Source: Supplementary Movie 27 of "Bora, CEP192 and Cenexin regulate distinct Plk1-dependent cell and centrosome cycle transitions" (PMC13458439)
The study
The authors deplete or inhibit proteins that activate the kinase Plk1 in cultured human cells and test what each does in the cell and centrosome cycles. Aurora-A is the kinase that phosphorylates Plk1.

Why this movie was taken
It belongs to the live imaging of S and G2 phase after siRNA. From the file order and the text, it is most likely the Aurora-A siRNA movie for S phase; the available legends stop before it, so this is not certain. The cells are hTERT-RPE1 with endogenously tagged mRuby-PCNA. The methods also list SiR-tubulin (microtubules) and SPY505-DNA. Colours are not stated: green is probably microtubules, and red and blue, overlapping in nuclei, are probably PCNA and DNA. The authors stage cells by nuclear PCNA: diffuse and low in G1, punctate in S, more uniform and brighter in G2. Single panel, one image every 10 min, clock in h:min. Scale bar 5 µm.

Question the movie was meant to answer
How does the nuclear PCNA pattern change over time in treated cells, and what does it say about the timing of S phase?

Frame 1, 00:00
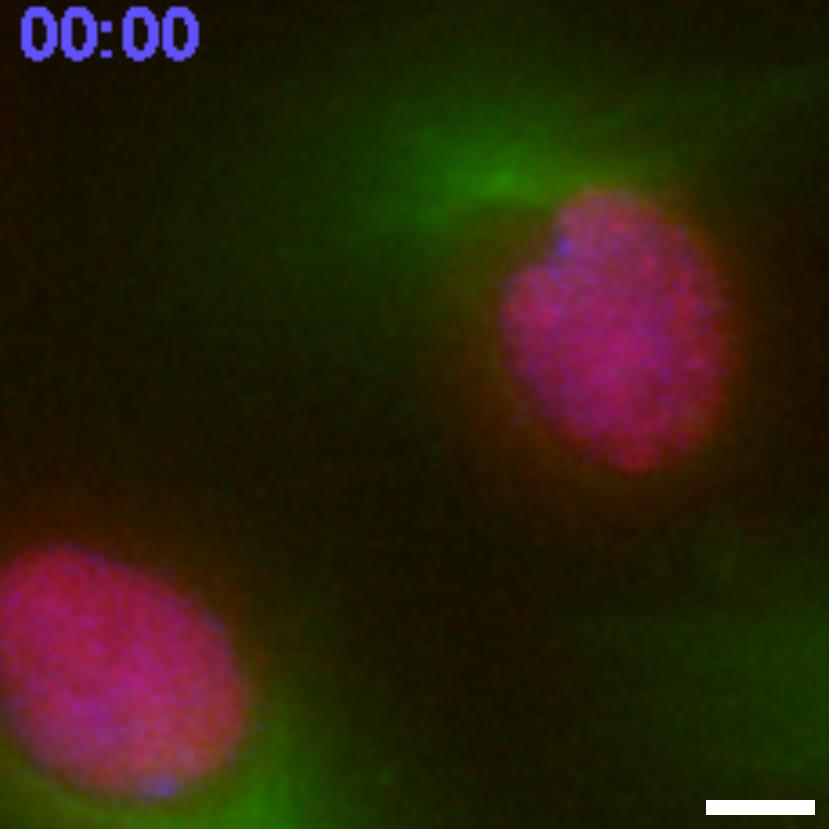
These two RPE1 cells are in interphase, with intact oval nuclei and PCNA concentrated inside them. PCNA is the ring-shaped clamp that tethers DNA polymerases to the template. In G1 most of it diffuses freely; as origins fire it loads at replication sites, giving many fine foci in early S and fewer, coarser ones in late S, and it is released when copying ends. Its pattern therefore reports when replication starts and stops. Aurora-A, with its cofactor Bora, is known to activate Plk1 ahead of mitosis, so if this is the Aurora-A knockdown, the test is whether replication itself needs the kinase or only the later steps toward division.

Neither cell yet shows the large, distinct foci of late S. In the upper cell PCNA is finely mottled, which could be early S with crowded small foci, or simply G1 or G2 protein excluded from nucleoli and dense chromatin; the lower nucleus is smoother and also not stageable from one frame. The probable microtubule signal converges beside the upper nucleus, near a notch in its outline, presumably at the centrosome, and forms no spindle. A guess is that microtubules or the centrosome press on the envelope there. Changes in PCNA texture over the coming hours should settle the stage.

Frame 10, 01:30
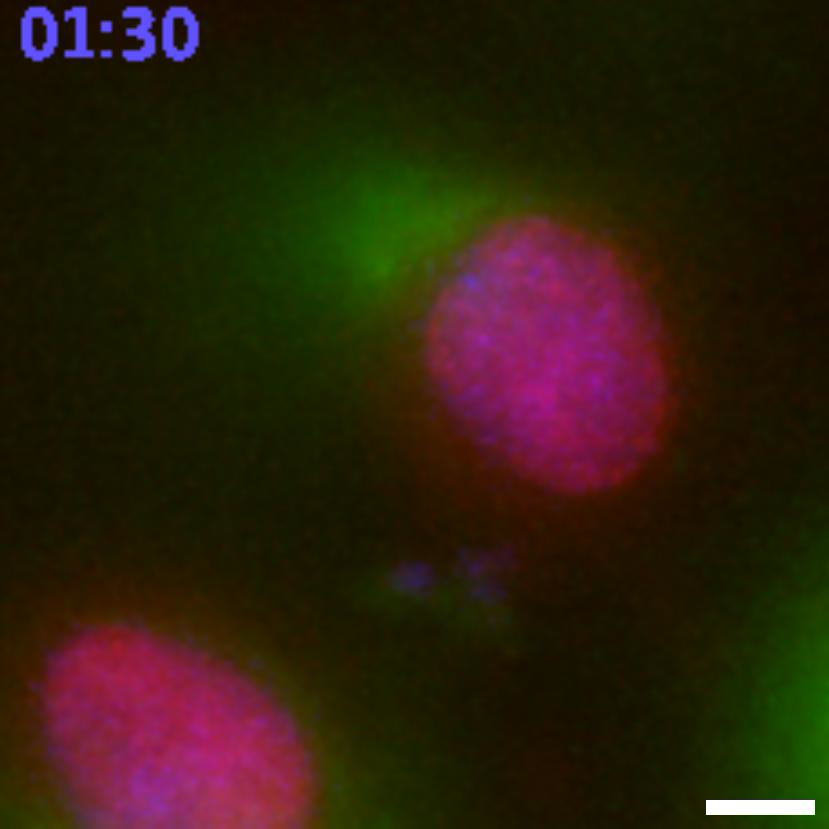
Both cells stay in interphase, and neither makes a visible replication transition in these 90 minutes. PCNA keeps its fine mottling in the upper nucleus and its smoother distribution in the lower one, without the coarse foci of late S. S phase in RPE1 cells typically takes several hours, so this steadiness still fits G1, early S or G2 and says nothing yet about a delay.

What does change is nuclear shape and position. The upper nucleus loses its deep notch within the first 20 minutes and stays roughly oval, at most slightly flattened on that side. The probable microtubule focus remains close by throughout, so its proximity alone does not explain the notch; a passing change in cytoskeletal force on a pliable envelope is a better guess. Both nuclei shift as the cells probably crawl, and the upper one keeps its microtubule focus alongside, as expected if the centrosome is tethered to the envelope through dynein and LINC complexes.

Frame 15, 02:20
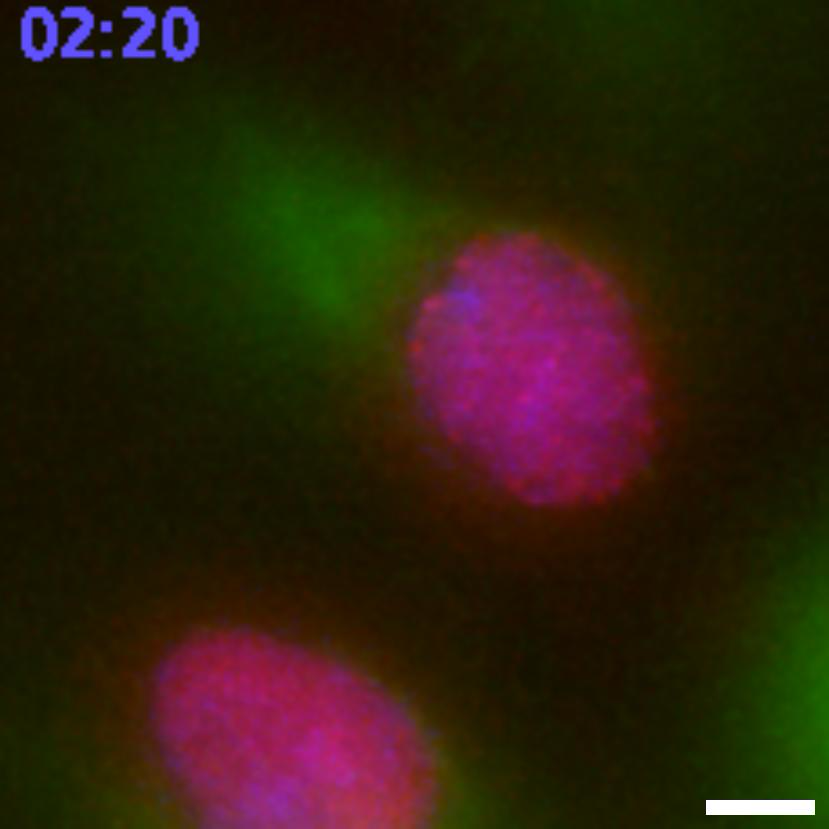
The upper cell is most likely replicating, and its replication sites are shifting. Between about 01:50 and 02:20 its PCNA gathers into small, discrete foci, many along the nuclear rim. In other mammalian cells, early S foci fill the interior, while mid S foci line the periphery and nucleoli as heterochromatin there is copied. This favours the earlier mottling being early S and the cell now entering mid S, although a slight focus change could also sharpen the rim. The large, sparse foci of late S have not appeared. If this is the Aurora-A knockdown, replication is proceeding despite it, but its duration cannot yet be judged.

The lower nucleus keeps smooth PCNA, so it is probably in G1 or G2, and travels roughly 5 µm in 50 minutes while the upper one barely moves. The cell is probably migrating, which shows the two cells are at different cycle stages and behave independently. The microtubule focus beside the upper nucleus becomes more diffuse and lies slightly farther away, with no spindle.

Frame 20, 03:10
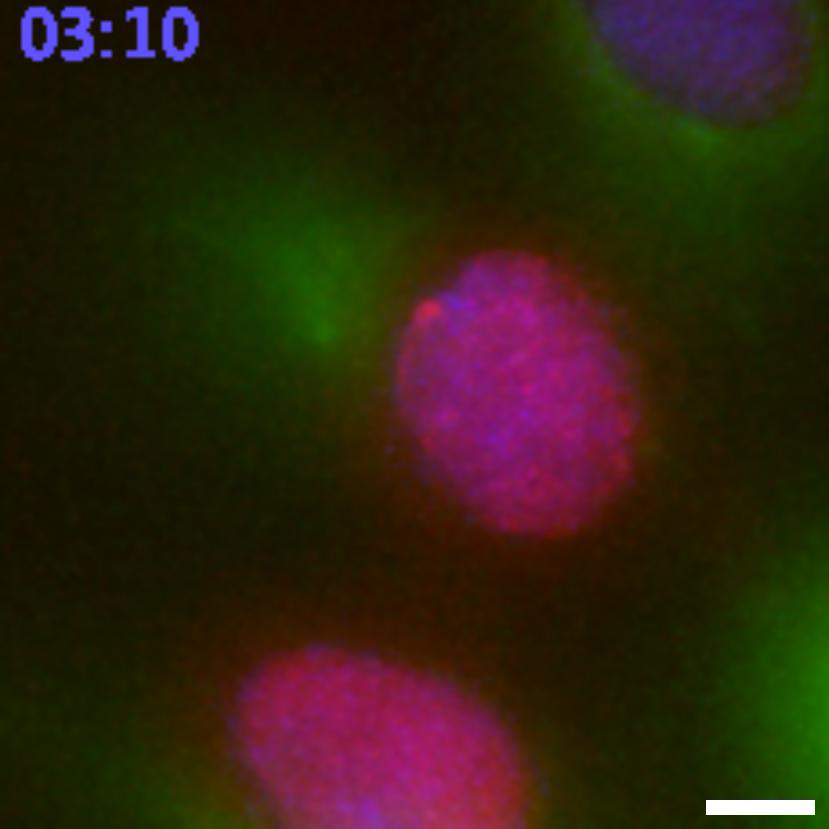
The upper cell is still replicating, probably in mid S and heading toward late S. Its PCNA keeps the fine rim foci, and from about 02:40 one site at the rim, beside a DNA-dense patch, brightens and enlarges and is still there at 03:10. Persistence over several frames argues for a cluster of active forks rather than noise. A guess is that a block of peripheral heterochromatin is being copied, perhaps the inactive X, since RPE1 cells are female; a fold in the envelope could look similar.

A third cell moves in by 03:00 with much less PCNA relative to DNA and no foci, which fits G1, unless it simply carries less tagged protein. Against it, the lower cell's bright, smooth PCNA now favours G2 over G1, though that cell shows no sign of mitotic entry as it keeps migrating.

The probable microtubule signal beside the upper nucleus tightens to a point, consistent with an interphase centrosome, with no spindle.

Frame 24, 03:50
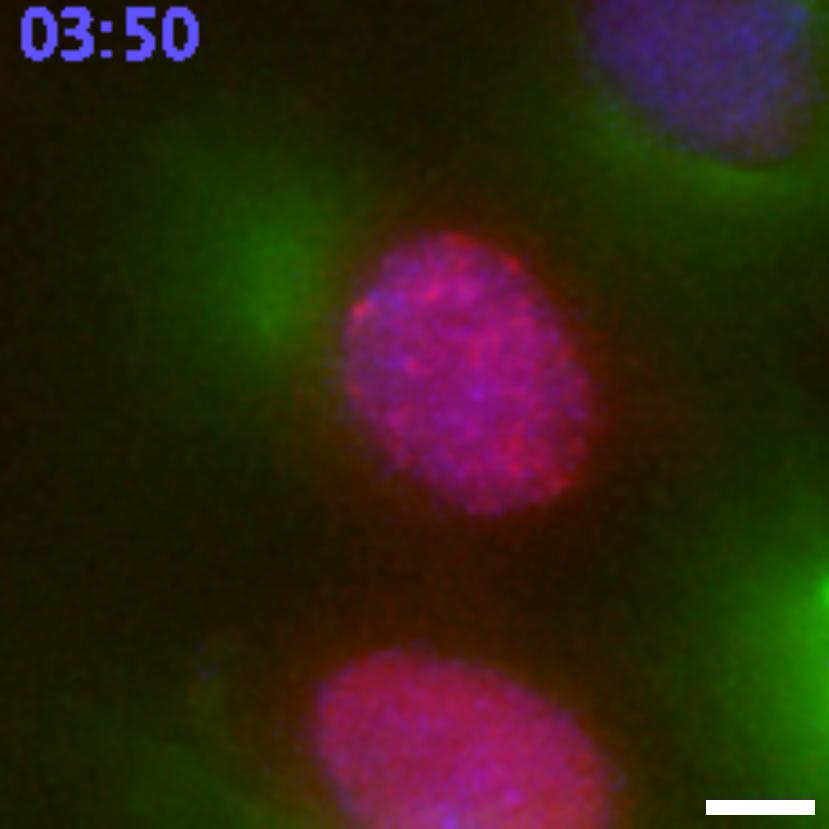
The upper cell is advancing through mid S phase, as loaded PCNA resolves into more distinct foci. By 03:50 they line much of the nuclear rim and also stand out in the interior, while the PCNA between them hardly changes, so the foci themselves are loading more; they are not yet the few large foci of late S. Sites at one nuclear pole brighten from about 03:20 to 03:40 and then weaken. This probably reflects PCNA unloading from finished replicons and loading at newly fired ones nearby, although nuclear tilt could contribute. The prominent rim site is smaller and less dominant but still visible after about 70 minutes, which fits a chromatin block partly copied; it does not prove that block is the inactive X.

The upper nucleus and its probable centrosome shift together by about 2.5 µm, supporting the proposed tethering. The lower cell keeps migrating with bright, smooth PCNA, still most consistent with G2, and the third stays low and focus-free, as in G1. If Aurora-A is depleted here, ongoing replication tolerates it.

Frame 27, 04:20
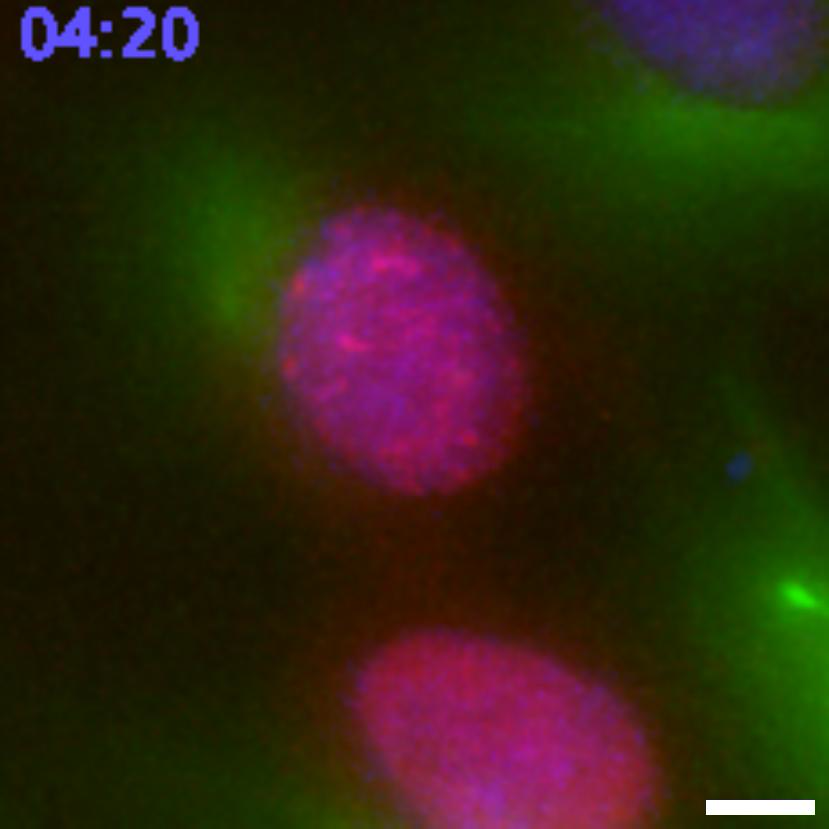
The upper cell is probably moving from mid toward late S, as replication concentrates into fewer, larger sites. From 04:00 one interior PCNA focus brightens and then persists, and by 04:20 a cluster near one nuclear pole has grown into a broader patch, while the rim keeps only scattered foci. PCNA has probably unloaded from many finished peripheral replicons and accumulated where forks cluster in late-copied heterochromatin, perhaps around nucleoli. Nuclear tilt could alter the rim, but not easily explain the lasting interior sites. Replication has now been followed for about 2.5 hours since rim foci appeared, too little to judge a delay.

The upper nucleus moves about 3 µm toward its probable centrosome, which shifts less, so the gap narrows; dynein pulling on the envelope is a plausible cause. The lower cell keeps smooth PCNA, as in G2, without mitotic entry. Beside them, a neighbour brings in a bright microtubule rod about 2 µm long, possibly a primary cilium or midbody.

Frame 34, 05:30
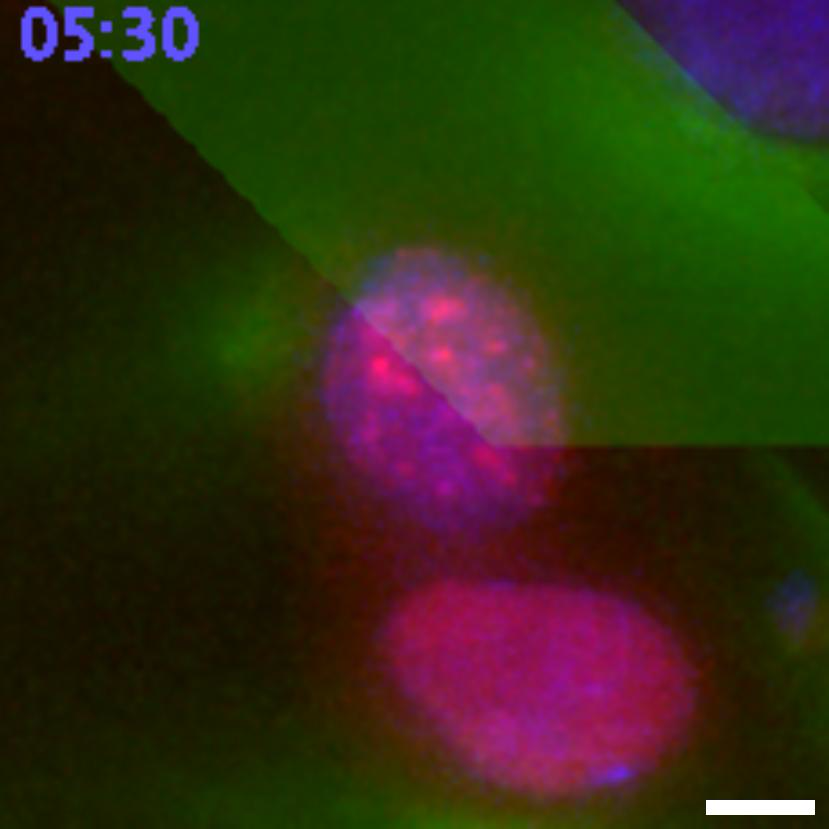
The upper cell has now entered late S phase, the stage its PCNA had been approaching. Rim foci fade, and from about 05:00 PCNA gathers into a few large interior sites, the brightest growing strongly by 05:20, while the nucleoplasm between them dims little. Finished replicons have probably released their clamps while forks cluster in the last heterochromatin blocks to be copied. About 3.5 hours have passed since rim foci appeared, and this early-to-late order looks normal. If Aurora-A is depleted, replication is advancing without an obvious block. The straight-edged bright wedge in the microtubule channel is an image-assembly artefact, not new microtubules.

The lower cell migrates until its nucleus almost touches the upper one, with PCNA still smooth. It has gone 5.5 hours without foci or mitotic entry, whereas the cell in the study's siControl G2 movie divides about four hours after its last foci; a long G2, as weak Plk1 activation could cause, is therefore plausible. G1 is less likely, because this type of reporter rises at S phase onset and is lost in quiescence (PMC5464964), yet PCNA here is at least as high as in the replicating neighbour. A persistent DNA-dense, PCNA-poor spot at its edge may be compact chromatin or a micronucleus.

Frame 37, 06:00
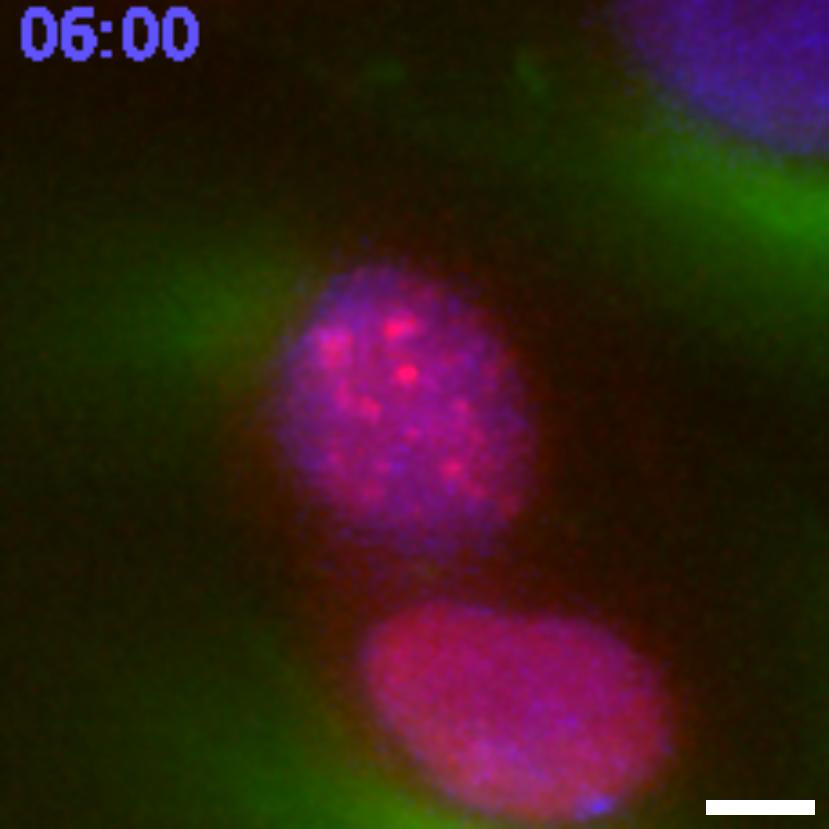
The upper cell remains in late S phase, with replication shifting between a small set of long-lived sites. Two bright PCNA sites in the nuclear interior persist throughout, while the elongated cluster nearer the centrosome side fades after 05:30 and a patch beside it strengthens from 05:40 to 06:00. Some forks there have probably finished and unloaded their clamps as neighbouring heterochromatin began copying, although slight nuclear rotation could alter relative brightness. The foci have not dispersed into uniform nuclear PCNA, so S phase is not over about four hours after the rim foci appeared. A fair judgement of delay needs that endpoint and control cells.

The lower cell's PCNA stays smooth, with no mitotic entry, leaving long G2 versus G1 unresolved. Its nucleus develops a shallow dent by 06:00 on the side facing its neighbour, perhaps from cytoskeletal or cell-contact forces. The DNA-dense spot moves with that nucleus, so it is attached to it or lies within it. The upper nucleus and its now blurred microtubule focus also shift together, again suggesting tethering.

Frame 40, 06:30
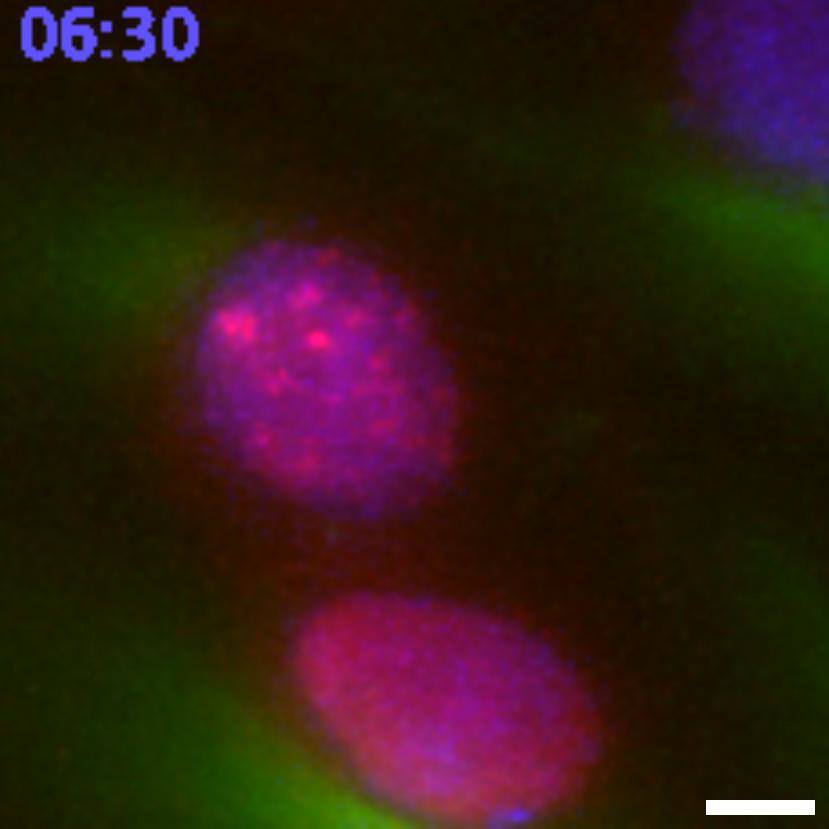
The upper cell is still in late S phase, and its replication is shifting between heterochromatin blocks rather than narrowing to fewer of them. The patch nearest the centrosome keeps loading PCNA and by 06:30 is the largest site, while one compact interior focus stays bright. The neighbouring elongated site weakens slightly, and the strongest spot in the opposite half of the nucleus fades by 06:30, yet the number of clear sites does not fall, staying at roughly fifteen to twenty. Some forks have probably terminated and released their clamps while others fire nearby, although nuclear tilt could dim some sites. Bright foci remain, so S phase has not ended about 4.5 hours after the rim foci appeared.

The lower cell's nucleus loses its dent by about 06:20 as the gap to its neighbour widens slightly, so the dent was elastic and fits a passing contact or cytoskeletal force. Its PCNA stays smooth, with no mitotic entry. Both nuclei move about 4 µm the same way while the third moves oppositely, which points to cell movement rather than stage drift. The upper cell's blurred microtubule focus travels along too.

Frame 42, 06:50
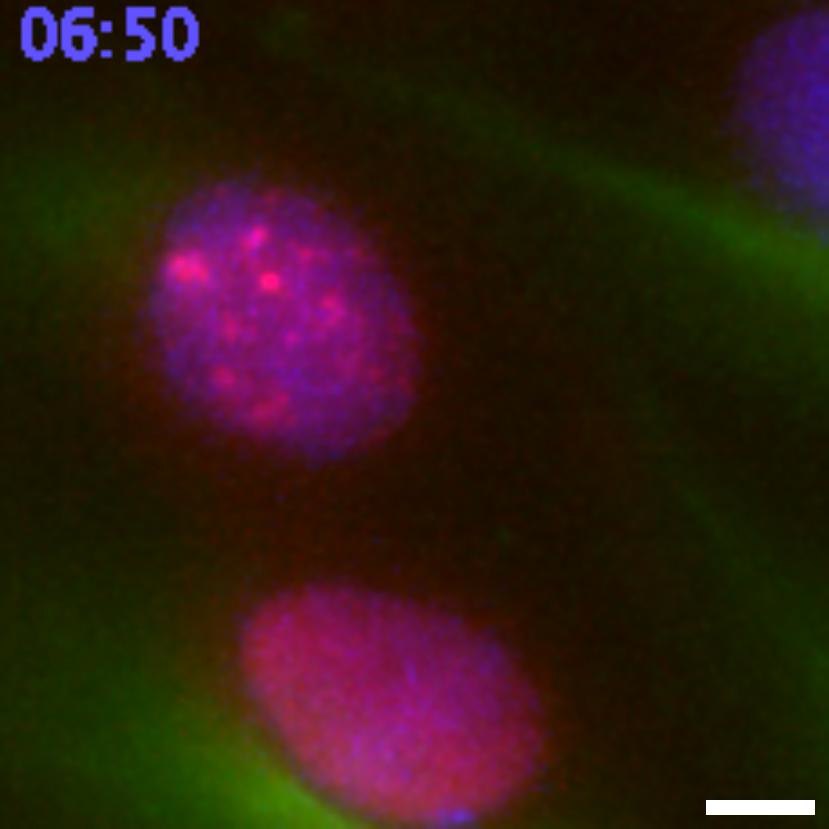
The upper cell is still in late S phase, and its main replication sites are holding rather than finishing. The large patch nearest the centrosome side and the compact interior PCNA focus stay bright throughout, and the elongated site between them sharpens again by 06:40. Weaker sites in the opposite half are also clear at 06:50, so replication is still spread across the nucleus. Long-lived sites do not require long-lived clamps: neighbouring replicons in one heterochromatin block probably fire in turn, each reloading PCNA. S phase remains open nearly five hours after the rim foci appeared, still no proof of delay without controls.

The lower cell keeps smooth PCNA and the attached DNA-dense spot, with no mitotic entry. The upper nucleus moves about 3.5 µm, partly away from its neighbour, so the gap between the nuclei widens, consistent with two independently crawling cells.

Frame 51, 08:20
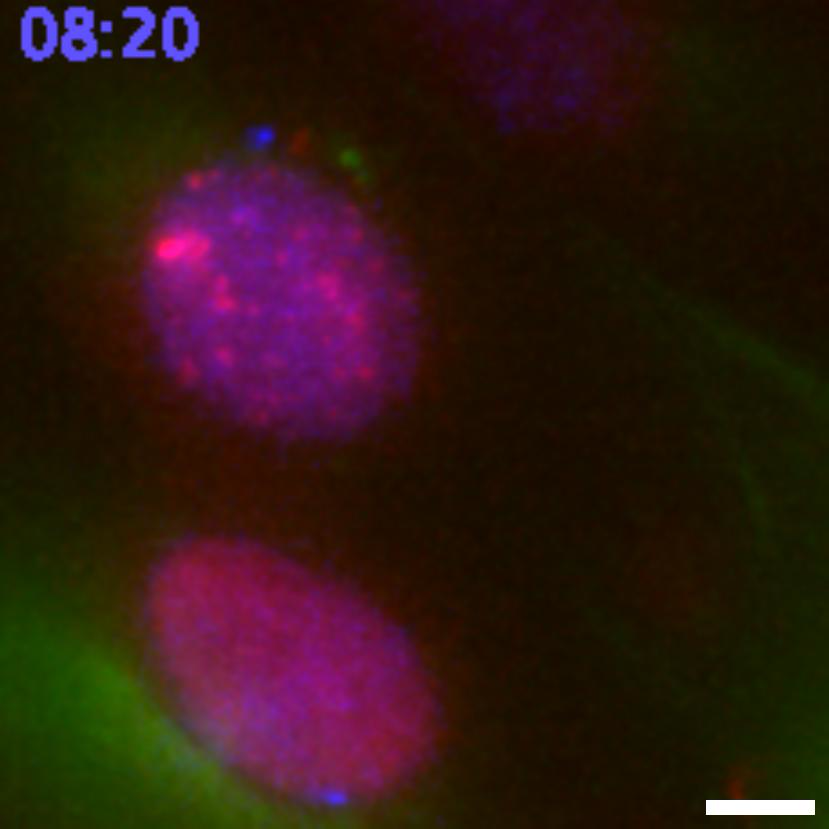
The upper cell is nearing the end of late S phase but has not finished, because one chromatin block still holds heavily loaded PCNA while replication elsewhere winds down. The large patch on the centrosome side becomes the strongest site at about 07:00 and dominates alone from about 07:40, whereas the compact interior focus and the site beside it fade after 07:20. Their forks have probably terminated and released their clamps. Smaller foci remain scattered through the nucleus at 08:20, so many replicons are still active there. The patch has now lasted about 2.5 hours, which suits a long satellite-rich heterochromatin block copied in steps, though its identity is a guess. Some 6.5 hours after rim foci appeared, S phase remains open; calling that slow still requires controls.

The lower cell keeps smooth PCNA and its attached DNA-dense spot, without mitotic entry, as its nucleus travels about 5 µm. The spots above the upper nucleus at 08:20 are displaced between channels, so they are probably a drifting particle, not a micronucleus or centrosome.

